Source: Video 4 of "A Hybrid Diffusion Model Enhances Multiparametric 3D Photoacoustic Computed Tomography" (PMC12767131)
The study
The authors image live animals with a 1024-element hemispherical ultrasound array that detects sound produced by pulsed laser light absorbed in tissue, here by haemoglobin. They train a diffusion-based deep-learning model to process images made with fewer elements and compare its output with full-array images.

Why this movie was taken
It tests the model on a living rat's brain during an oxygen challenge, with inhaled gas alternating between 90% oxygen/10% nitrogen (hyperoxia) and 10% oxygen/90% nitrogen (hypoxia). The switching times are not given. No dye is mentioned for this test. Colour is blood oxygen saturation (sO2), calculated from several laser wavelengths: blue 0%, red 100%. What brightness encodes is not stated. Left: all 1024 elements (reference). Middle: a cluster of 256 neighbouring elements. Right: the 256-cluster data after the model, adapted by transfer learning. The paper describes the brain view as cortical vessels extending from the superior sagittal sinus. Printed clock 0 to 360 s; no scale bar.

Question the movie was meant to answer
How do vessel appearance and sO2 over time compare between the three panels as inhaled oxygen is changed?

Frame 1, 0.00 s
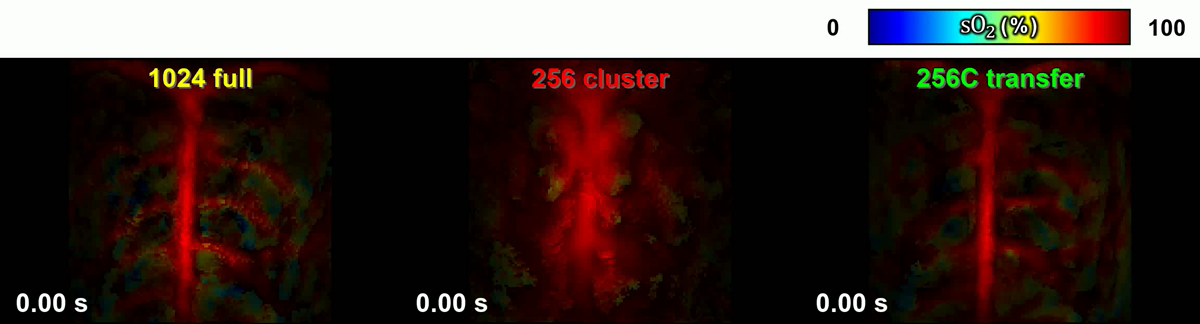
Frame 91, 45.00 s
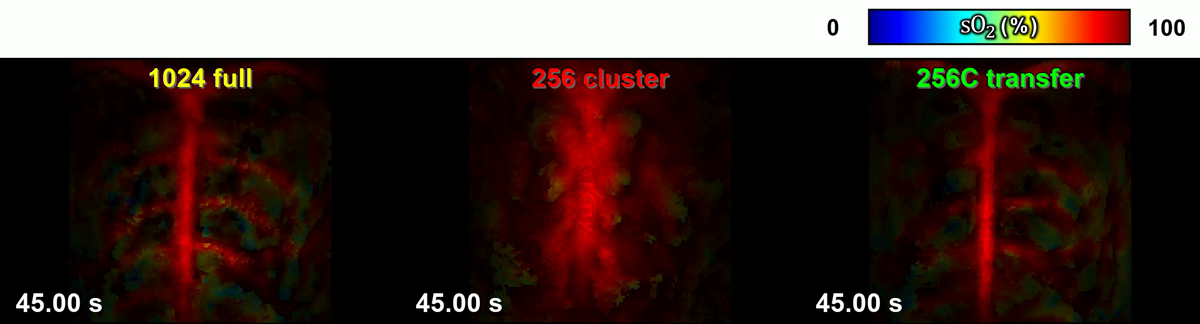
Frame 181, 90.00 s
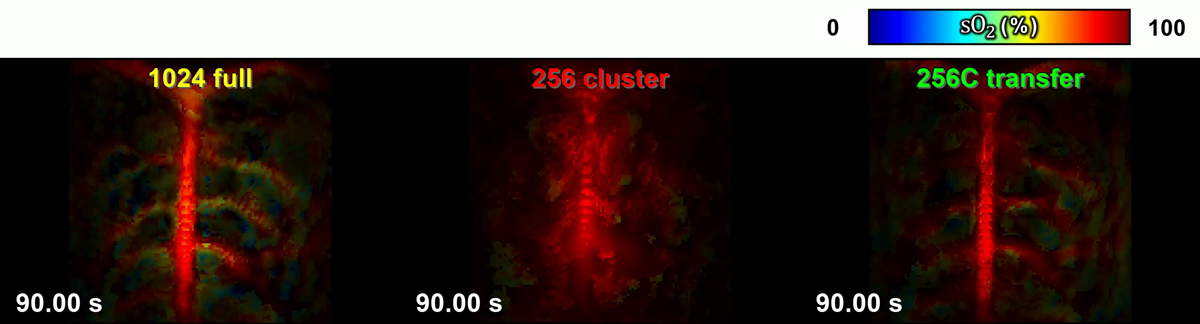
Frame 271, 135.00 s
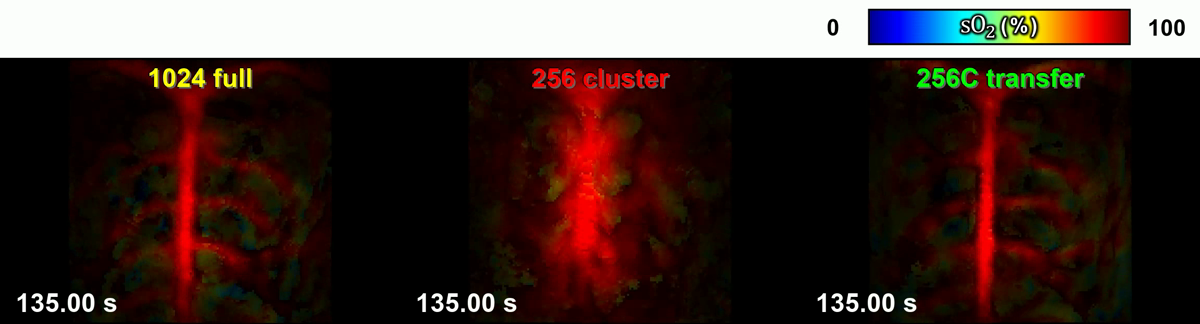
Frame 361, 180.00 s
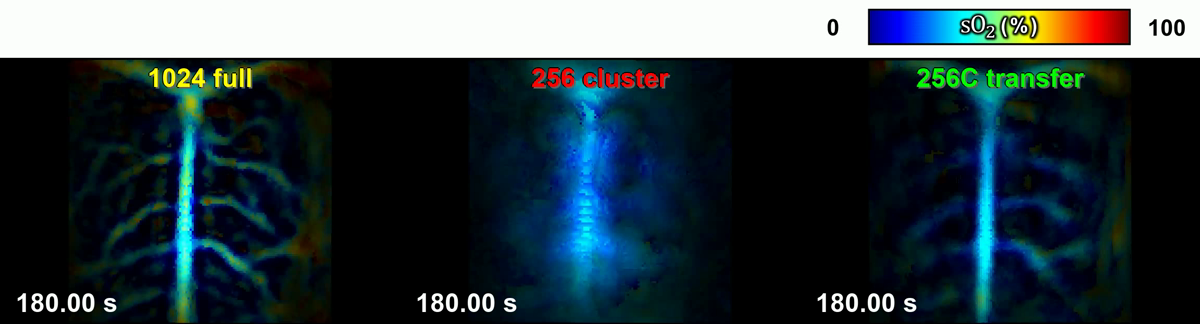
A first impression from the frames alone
Reference and cluster sO2 err in opposite directions in the same second, and similar patterns return, possibly aliased breathing. Seen: when the reference sinus dips and beads (19, 72, 112, 270, 280, 357 s), the cluster reads near the top of the scale. When the cluster stripes (30, 123, 318 s), the reference is uniform. In hypoxia the pair also separates (185 and 195 s). Very similar cluster stripe patterns return at different times (10 and 20 s; 102 and 113 s), so the disturbance revisits similar states instead of being random. The printed clock in the sheets takes whole-second values although the file has two frames per second, so each image is probably held for two frames and sampling is 1 Hz. Established: blood along a whole sinus cannot desaturate and reload within a second or two, and an anaesthetised rat breathes at about this rate or faster. Inference: breathing motion between laser wavelengths, aliased by 1 Hz sampling, would give recurring states and runs of dips. A simple laser-energy error should push both detector sets the same way, so the opposite signs favour geometry or motion.

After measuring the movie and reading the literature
Opposite oxygen errors are probably a measurement artefact
In one rat recording, second-long oxygen swings in a brain vein run in opposite directions in images made from all detectors and from a quarter of them, which fits a measurement error better than real blood changes; whether breathing causes it is untested.

What could not be tested comes first. There is no gated recording, motionless animal, single-wavelength image or pulse log, and the breathing test failed in two of three gas phases. The cause is therefore inferred.

What is seen is solid for this one recording. The superior sagittal sinus drains much of the cortex, and its blood cannot lose and regain forty saturation points in a second or two. The full-array panel shows such swings, and the 256-element cluster moves oppositely: in 11 of 11 listed seconds, and in all three gas phases (rho -0.46 to -0.66), well outside a circular-shift null. No hyperoxic second of 221 held a dip in both, against about five expected, although the ceiling limits that count.

Video 1 narrows the claim. It shows the same recording with a 128-element cluster. That cluster does not oppose the reference (rho +0.55, +0.22, +0.02). At 19, 112 and 270 s it dips with the reference; at 318 and 343 s it stays high while the 256-cluster falls. The swings thus depend on the detector set, which speaks against real blood. 'Reference and cluster err oppositely' holds for this 256-cluster, not for clusters in general.

The stripes are one fixed template with two polarities, so their return does not show a cycle. A shift between wavelength images would produce this, but polarity largely follows the inhaled gas, so clipping or blood spectrum may set it.

Breathing is unproved. It runs near 0.7 Hz in the heart movies and would alias to 0.3 Hz. Excess power there occurs in the first hyperoxia only, in a band chosen after a peak was seen, beside a stronger 0.5 Hz alternation that breathing at 0.7 Hz would not give. Other results point away from motion: the full-array error is nearly field-wide and lateral shifts are tiny. They suit timing or energy faults, but stripes and cluster disagreement suit energy alone poorly. I cannot separate these.

The text passages read do not discuss the swings, and Fig 5a plots a much smoother trace. Fig S10, which shows this experiment, could not be opened. The nearest paper, PMC9811490 from the same group, acknowledges four-pulse motion artefact and removal of respiration artefacts; mismatch between sequential wavelengths is well known.

Verdict: real in the pixels of one recording and almost certainly an artefact, of a known general class. In this movie the 1024-element panel should not be read as second-by-second truth.

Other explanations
1. Aliased breathing as the main driver, about 20% (part of the motion share). Failed to replicate: power at 0.27-0.33 Hz, expected from 0.69-0.70 Hz breathing in the heart movies, is raised in 1 of 3 phases (first hyperoxia, joint p 0.012) but not in hypoxia (p 0.68) or the second hyperoxia (p 0.17). The band was chosen after a 0.298 Hz peak had been seen, and that joint score leaves out multiple-testing correction across phases. The 256-cluster mean itself shows none in the first hyperoxia (p 0.73). Power at 0.47-0.50 Hz in the same phase is stronger for the full array (p<=0.001), is not predicted by 0.7 Hz, and is also absent later. The heart movies are a different scan, so breathing here is unknown and may vary with gas. My synthetic control always detected a 0.69 Hz source but is more favourable than real data.

2. Laser-energy error, about 20%. For: field-wide uniformity; unequal errors over the four pulses could give opposite signs, so opposite signs alone do not exclude it. Against: the two clusters disagree in listed seconds though probably from one pulse; simple scaling should not make stripes; images are stated to be normalised by measured laser power. Not testable without pulse energies.

3. Real blood change, <2%: different detector sets read different values in the same second.

4. Compression or decoding, <3%: two separately encoded reference panels differ by a median 0.31 grey levels, successive images by 7.99. Ceiling clipping does distort the hyperoxic amplitudes.

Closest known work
Nearest: PMC9811490 (DL-PACT, same group; opened, passages). Same: rat brain oxygen challenge with the same gases, cluster view extracted from the full view, four pulses per full image; it acknowledges heartbeat motion artefact from those four pulses, says respiration artefacts are removed in post-processing, reports 0.7 Hz respiration, and median-filters against pixel-wise mismatch. Different: the passages read do not report full and cluster sO2 erring oppositely. It used two wavelengths, whereas the present paper states four.

PMC12796235 (Motion score; opened, passages). Same: motion between sequential wavelengths corrupts spectra. Different: handheld clinical imaging, no comparison of detector subsets.

PMC9775698 (abstract only) and PMC5974565 (abstract opening only): motion harms sO2; fast tomography captures breathing.

Left as new: only the measured opposite sign for one 256-element cluster in one recording, which the 128-element cluster does not share.

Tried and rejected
Free-peak spectra of full minus cluster: p 0.024 first hyperoxia (peak 0.5 Hz), 0.34 second, 0.13 hypoxia; neither half of the first hyperoxia alone significant (0.48, 0.11). Stripe-score spectra: full in first hyperoxia p 0.006 at 0.5 Hz, 128-cluster in hypoxia p 0.025 at 0.197 Hz, the other seven above 0.05, uncorrected. Sinus position does not track full-panel sO2 in hyperoxia (rho 0.14, -0.18) but does moderately in hypoxia (0.34; registered shifts -0.51 and 0.44) with tiny shifts; this gives motion some weak support. Brightness against sO2 was set aside because dark red and dark blue confound the two. Discrete versus continuous shift: the stripe scores look continuous, which gives no support to a single fixed timing step. Model panel: Video 4's model residuals follow Video 1's 128-cluster (rho 0.76-0.91) more than their own 256-cluster input (0.35-0.72); the two model panels are different images, and the reason was not pursued. Held-frame claim: only every second file frame was available; whole-second clocks fit 1 Hz, but frame holding was not tested.

